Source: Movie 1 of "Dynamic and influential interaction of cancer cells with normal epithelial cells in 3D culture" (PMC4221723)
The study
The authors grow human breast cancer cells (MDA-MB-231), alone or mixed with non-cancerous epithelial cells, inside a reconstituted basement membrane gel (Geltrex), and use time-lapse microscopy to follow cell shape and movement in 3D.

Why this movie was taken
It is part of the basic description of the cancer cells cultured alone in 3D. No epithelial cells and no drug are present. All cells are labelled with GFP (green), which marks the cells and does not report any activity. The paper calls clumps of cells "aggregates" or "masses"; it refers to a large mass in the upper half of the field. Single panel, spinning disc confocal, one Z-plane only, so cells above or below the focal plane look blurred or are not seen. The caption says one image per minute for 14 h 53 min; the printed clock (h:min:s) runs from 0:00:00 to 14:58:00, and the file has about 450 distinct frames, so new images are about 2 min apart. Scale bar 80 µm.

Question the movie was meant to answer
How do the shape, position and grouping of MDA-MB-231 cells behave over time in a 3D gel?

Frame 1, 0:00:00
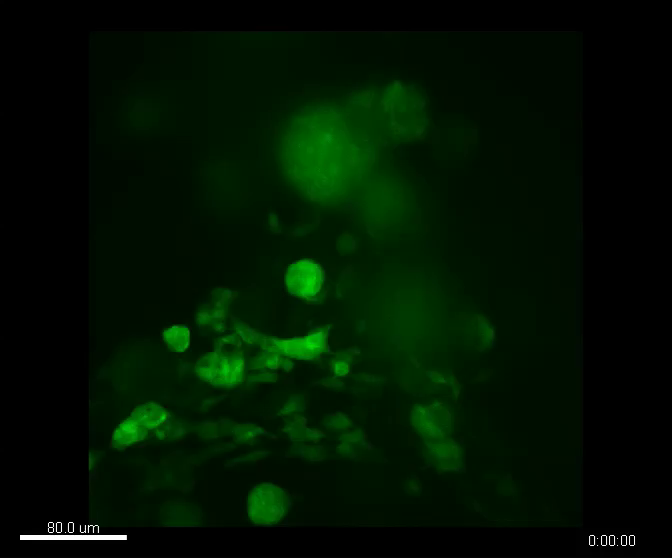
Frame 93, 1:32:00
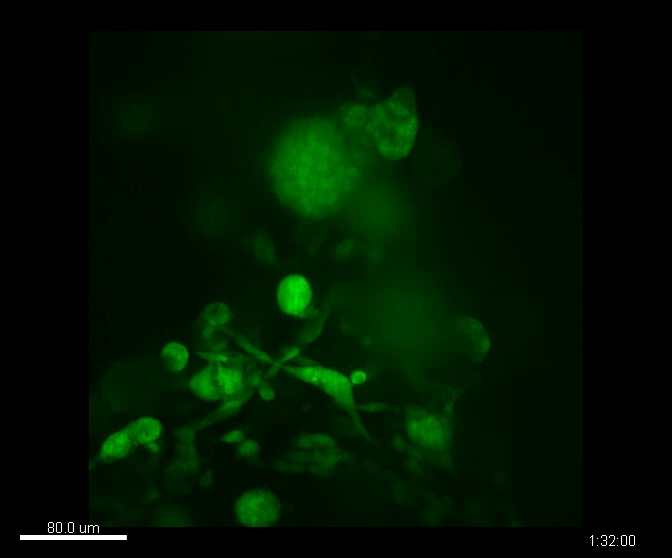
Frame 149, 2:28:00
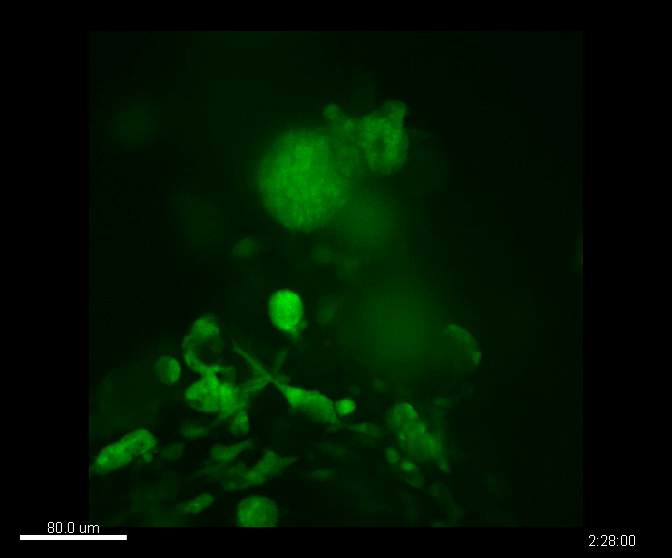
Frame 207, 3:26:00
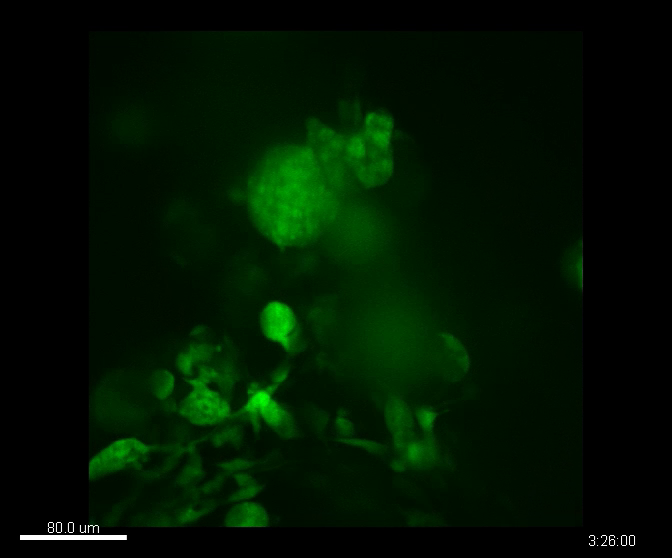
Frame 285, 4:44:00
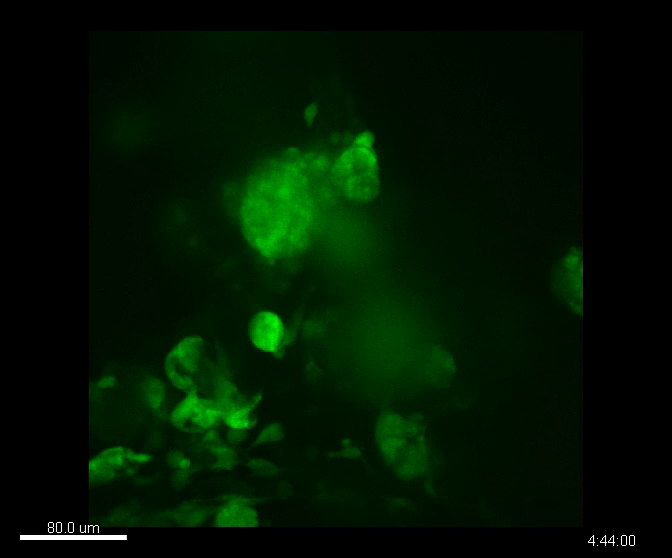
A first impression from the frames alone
The shared drift is not rigid: bodies at different places and depths move by different amounts, so the gel itself may be deforming. Seen: rough contact-sheet estimates put the bright round body and large mass about 155-160 µm from where they started, but the defocused ball only about 90 µm. In the last 2.5 h the isolated aggregate shifts about 35 µm and the blurred ball about 15 µm. Up to 3:24, cells on one side of the field move mostly downward while the faint round body opposite moves less and more sideways, which suggests slight rotation or shear. Pure stage drift would move every body equally. Inference: the gel may be creeping, shearing with depth, detaching, or being pulled by cells. Every drift-corrected speed in the notes then depends on the reference body used. The summary's 'gel or stage drift' would lean toward gel.

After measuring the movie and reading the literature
Cell clumps in one gel drift unequally
Over 15 hours many cancer-cell clumps in this gel drift the same way but by clearly different amounts, so the motion is not only the microscope stage moving; whether the gel or the cells carry them, and whether depth sets the difference, cannot be settled from this movie.

What cannot be tested comes first: the gel is invisible, and there are no beads, z-stack, dish mark, cell-free gel or inhibitor. Gel deformation, depth and cause therefore remain inferences. What can be tested is whether the bodies share one translation. They do not.

I tracked compact bodies through the 450 kept frames. Four unlike in-focus bodies, the round body, large mass, ring cluster and faint round body, travel down and left by 143-163 µm in 15 h. The blurred ball among them travels 86 µm. An isolated blurred spot at the upper left had moved 40 µm at 11 h, when the round body had moved 109. The late-arriving aggregate moves 41 µm in 3 h, against 38 for the round body and 23 for the ball. Rigidly shifted frames and planted blurred bodies were recovered nearly in full, until two of four planted bodies merged with real ones. Stage drift alone is thus excluded, although a uniform stage part may lie underneath.

Is the difference set by depth? Only partly supported. Fits to in-focus bodies show in-plane strain too. At 3:20 the ball's misfit is no larger than that of some in-focus bodies. By 5 h it is 18-19 µm against a maximum of 10-16.5, and by 11 h 44 against 19. Against depth as a rule, a blur score does not predict speed in any movie; of six blurred bodies in the main movie three are slow, one intermediate and two fast, and some sharp bodies near the bottom are slow. Movie 3 gives the clean pattern, 2 of 2 sharp bodies fast and 4 of 4 usable blurred ones slow; Movie 2 is mixed. Unequal motion itself is present in 3 of 3 monoculture movies.

The steady parallel paths of unlike bodies suit a creeping or contracting cell-gel composite, which I put at about 50%. Collective or individual cell movement through a slower gel (30%) and passive gel sliding (16%) stay open.

The source text describes aggregates changing location and suggests cell movement within the mass as the drive; in the passages read and in Figure 1 it does not discuss drift or gel movement. Co-movement of cells and Matrigel is published (PMC6834294), as is long-range matrix displacement by MDA-MB-231 spheroids (PMC13768457). What remains is a modest new instance and a caution: aggregate speeds in these movies depend on the chosen reference body, and some apparent motility may be transport.

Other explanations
1. Stage or dish drift as the only cause: about 2%. Against: rigid motion is recovered exactly by the same estimator, yet real bodies differ by 59-81 µm. A uniform stage component beneath the differences is not excluded; if the slowest spot were fixed to the dish it could be nearly 4 µm/h. Different directions in Movies 2 and 3 argue against that only if all three were filmed in one session, which is inferred.

2. Cells and aggregates moving collectively, or individually, through a gel that hardly moves: about 30%. For: visible migrating cells and strands, slow and fast bodies side by side, no blur-speed rule, and the paper's own view. Against: four unlike bodies share a steady path at about 10 µm/h.

3. Passive sliding, swelling, settling or detachment of the gel without cell force: about 16%. Cannot be separated without a cell-free gel.

4. Apparent slowness from defocus or changing visible part: about 2%. Against: planted-body tests and three agreeing estimators. Focus does change, so some z motion exists.

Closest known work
Nearest: PMC6834294 (opened at passages). Several cell types on Matrigel form networks with 'co-movement of cells and the local ECM', explained as elastoplastic creep from contractility. Same: cells and matrix move as a composite over hours. Differs: cells on top of Matrigel, other cell types, ECM features tracked directly. Left as new here: only unequal drift of embedded MDA-MB-231 bodies, including one slow body among fast neighbours.

PMC13768457 (opened at passages): MDA-MB-231 spheroids pull basement-membrane-extract landmarks inward, mean 2.9 µm/h, beyond 500 µm. Same: cell line and matrix class. Differs: landmarks tracked, motion centred on one spheroid; bodies here move up to about 10 µm/h.

PMC3137636 (opened at passages): tracking cells in 3D collagen gels; 'drift' there means tracker drift.

PMC9424768 and PMC5338862 (openings of abstracts only): mechanical communication of muscle cells on Matrigel; tumour aggregates coalescing in Matrigel.

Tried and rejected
Template tracking of the ball (slid onto the faint body) and unconstrained Gaussian fits (diverged). A general blur-speed rule: tested, no association in any of the three movies (n = 15, 6, 7; rho -0.25, 0.37, 0.25; p 0.36, 0.47, 0.59; the 7 in Movie 3 include the jumped track). My earlier affine fit of five bodies left out the lower-right cluster; repeated with 6 to 10 bodies and leave-one-out errors, which weakened the early-time case but kept the later one. Cross-movie correlation of frame-to-frame shifts was about zero: it gives no support for a common session. Shared frame-to-frame jitter of about 0.5 µm fits stage noise, but the upper-left spot's jitter was too noisy (r about 0.2) to separate stage from gel. Late tracks in Movies 2 and 3 jump to other objects and are not used.

